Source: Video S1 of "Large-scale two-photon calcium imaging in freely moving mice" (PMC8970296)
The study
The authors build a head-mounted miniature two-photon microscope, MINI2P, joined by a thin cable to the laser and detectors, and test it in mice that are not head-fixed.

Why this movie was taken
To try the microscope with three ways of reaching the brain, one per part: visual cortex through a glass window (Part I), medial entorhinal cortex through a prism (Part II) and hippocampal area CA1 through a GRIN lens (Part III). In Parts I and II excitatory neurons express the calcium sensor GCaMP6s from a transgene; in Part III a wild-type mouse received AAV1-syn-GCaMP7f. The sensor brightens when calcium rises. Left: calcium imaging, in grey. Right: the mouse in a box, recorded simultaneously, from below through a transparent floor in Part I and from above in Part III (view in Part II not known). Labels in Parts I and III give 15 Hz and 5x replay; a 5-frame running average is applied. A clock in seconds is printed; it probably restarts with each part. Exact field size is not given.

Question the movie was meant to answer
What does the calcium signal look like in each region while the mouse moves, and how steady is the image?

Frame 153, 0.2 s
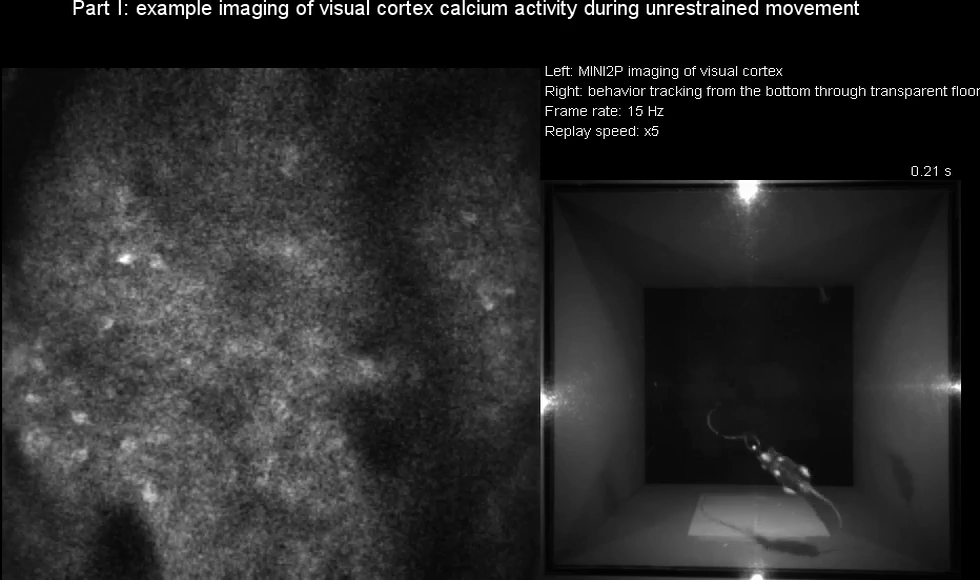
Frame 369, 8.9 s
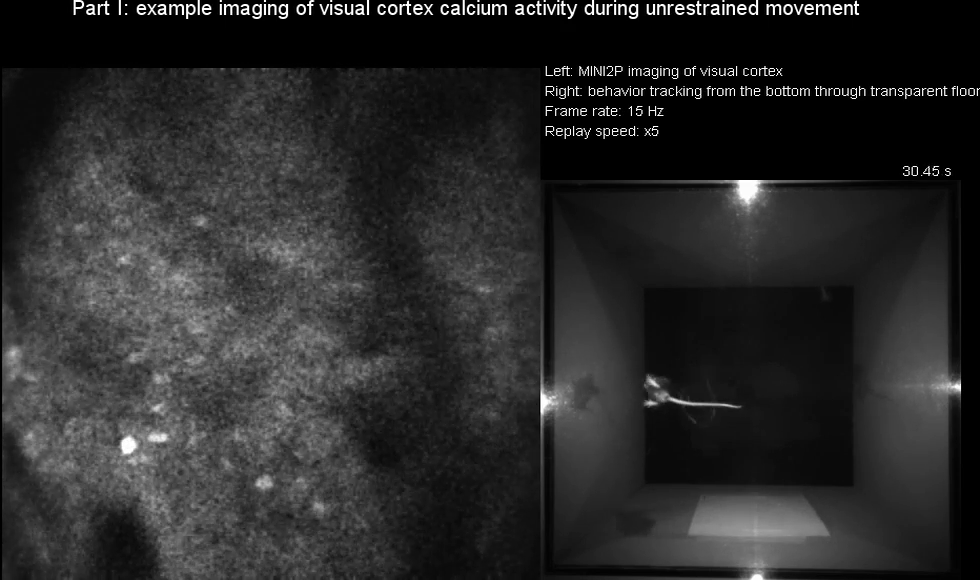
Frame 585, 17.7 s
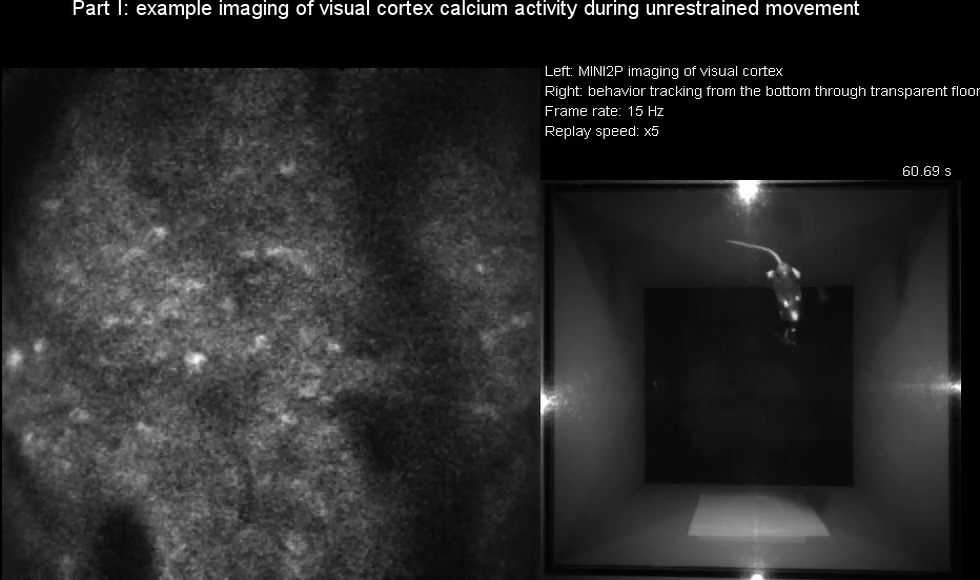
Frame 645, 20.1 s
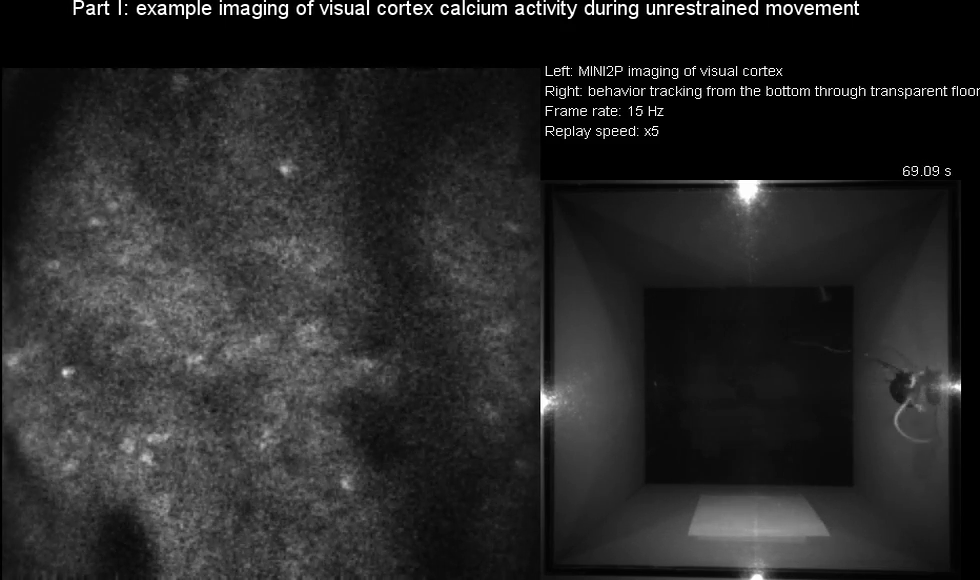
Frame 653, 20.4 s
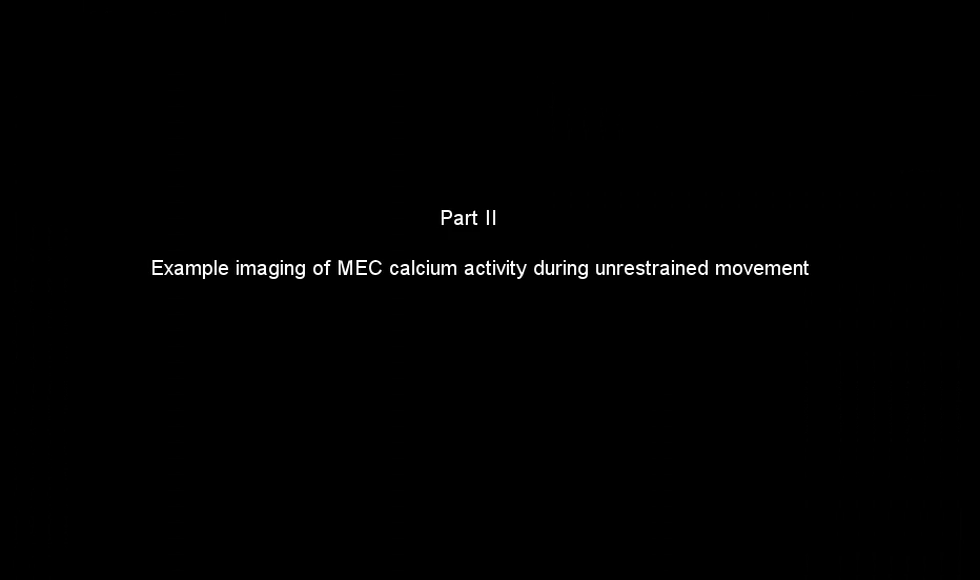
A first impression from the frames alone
One visual cortex neuron is bright in four separate episodes with the mouse at a wall, on at least three different walls. In the contact sheets a cell at the same tissue position is bright at 13.65, 41.65, 55.09 and 69.09 s, each time with the mouse against a wall (one side wall, a second wall, the opposite side wall, then the first again). Notes 1 and 3 describe its long bouts (7.5 to 19 s; from 65.17 s) as isolated events and do not link them. It is dim or absent in the sampled open-floor frames (20.93, 34.93, 48.37, 62.37 s). The link is imperfect, because it is dim at 27.65 and 30.45 s while the mouse faces another part of the wall zone. In other work, visual cortex carries head posture, locomotion and some location signals. The cell could therefore respond to a near surface, rearing or head tilt, wall brightness, or standing still, and chance is possible with this few visits.

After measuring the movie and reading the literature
Visual cortex cell also fires away from walls
A visual cortex neuron that looked as if it lit up whenever a freely moving mouse was at a wall began two of its four sharp bouts in the open, so this one minute gives no good evidence that it is a wall cell, and the source paper already plots clearer edge-preferring cells.

The test that would settle this, a map of the cell's activity over its full 20-minute recording, cannot be run from the movie. What follows rests on one cell in 70 seconds.

The first reader saw one visual cortex neuron bright in four still frames, each with the mouse at a wall. The cell is real and is the same each time: a compact soma, steady to 0.4 pixel, well above noise. At those instants the mouse was indeed near three different walls.

The continuous trace weakens the link. Of four sharp onsets, two began in the open. The episode sampled at 41.65 s is a small bump on the tail of a bout that began at 36.6 s with the mouse near the centre of the box, about 36 cm from every wall, and peaked at 37.7 s, still in the open. Another began at 48.9 s, 27 cm from a wall. Of seven visits to the wall zone, two produced nothing and two began with the cell dim. The cell is therefore not strictly a wall cell.

A looser tendency remains and should be stated. The cell is twice as bright in the wall zone, ranks second of 238 cells, and the correlation (r = 0.51) exceeds every time-shifted version, appears in both halves, and survives an estimate of underlying activity. With a decay kernel, wall zone explains more of the trace than vertical position does; without one, less. Rise size is unrelated to closeness to the wall. With so few visits and a hand-picked cell, this does not establish an edge preference. In three other visual cortex clips, apparent wall-linked cells were near chance in two and somewhat above in one.

Both open-floor bouts share a heading toward the upper right of the image, but overall heading tuning is not significant. Rearing, head pitch and gaze could not be measured. The cause is untested; ordinary mixed visual cortex activity is the most likely reading.

The source paper already holds the closest result. Fig. 2B circles a cell matching this one and includes its trace, without behaviour. Fig. S2F shows another visual cortex cell with events along all four edges in four of four recordings over 33 days, and Fig. S4D shows many edge-weighted maps. The passages read call these spatial tuning and do not name wall cells. Work in rats also describes place and posture coding in visual cortex. Even if this cell does prefer edges, it would add a weak example to what is plotted there.

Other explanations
Probabilities overlap; rivals are not exclusive.
1. Broad edge preference, as in Fig. S2F. For: statistics above. Against: open onsets, silent visits. About 0.2. A strict wall cell (active only at walls) is contradicted by the two open onsets: under 0.05.
2. Mixed heading and position cell. Both open-floor bouts came with a heading to the upper right of the image (about 50-55 degrees). Away from walls, inferred activity was 27.8 at headings of 15-95 degrees (13 frames) and 3.1 at others (53 frames). Against: headings were read by eye; window chosen after seeing the data; direction tuning not significant (p = 0.11 inferred, 0.81 raw), rank 46 of 238; fires at walls at opposite headings. About 0.25.
3. Preference for the upper or right part of the box. For: vertical r = 0.56; x plus y explains 41% of variance. Against: silent at upper left at 1.9-3.0 s. About 0.2.
4. Rearing, head tilt or local light. Some wall frames show a compact body with the microscope displaced toward image centre, but perspective from below can do this. The open-floor bouts occur in a stretched walking posture. Pitch and gaze cannot be measured: untested. About 0.15.
5. Standing still: speed r = 0.04, p = 0.33, and dim during the pause at 26-31 s. Rejected.
6. Motion or splice artefact: shifts <= 0.4 px, soma-shaped, no abrupt cut within Part I. Rejected. A focus change was not measured directly; the cell's own fast rises and slower decays argue against it.

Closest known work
Nearest: PMC8970296, the source paper (passages and figures opened). Same: edge-weighted activity of visual cortex cells in freely moving mice, plotted in Figs S2F and S4D from much longer sessions. Differs: this cell's activity is not plotted against position. Nothing is left as new beyond one weak, untested example.
PMC10319800 (passages opened): in freely foraging rats, 62% of visual cortex cells code pose or movement. Differs: species, electrophysiology, no wall claim in the passages read.
PMC4595967 (passages opened): rat V1 cells fire at set places on a track. Differs: linear track.
PMC11399390 (passages opened): cells tuned to the bearing of boundaries or box centre, 30% of postrhinal and 40% of retrosplenial cells in rats. Differs: other areas.
PMC7609058 (retrosplenial border cells) and PMC9616738 (look-up and look-down neurons in visual thalamus): search results only, leads rather than tests.

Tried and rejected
Drift, neighbouring cell and splice as causes. Speed or standing still. Pure heading tuning (p = 0.11-0.81). Wall thresholds of 8-18 cm all give r = 0.35-0.51 at the floor of the shift test, so the tendency is not a threshold choice; this counts for a wall preference. Limits: tracking failed in seven frames, which I placed by hand, and headings were read by eye. With about seven wall-zone visits and a p floor near 0.009, the shift test is weak either way.

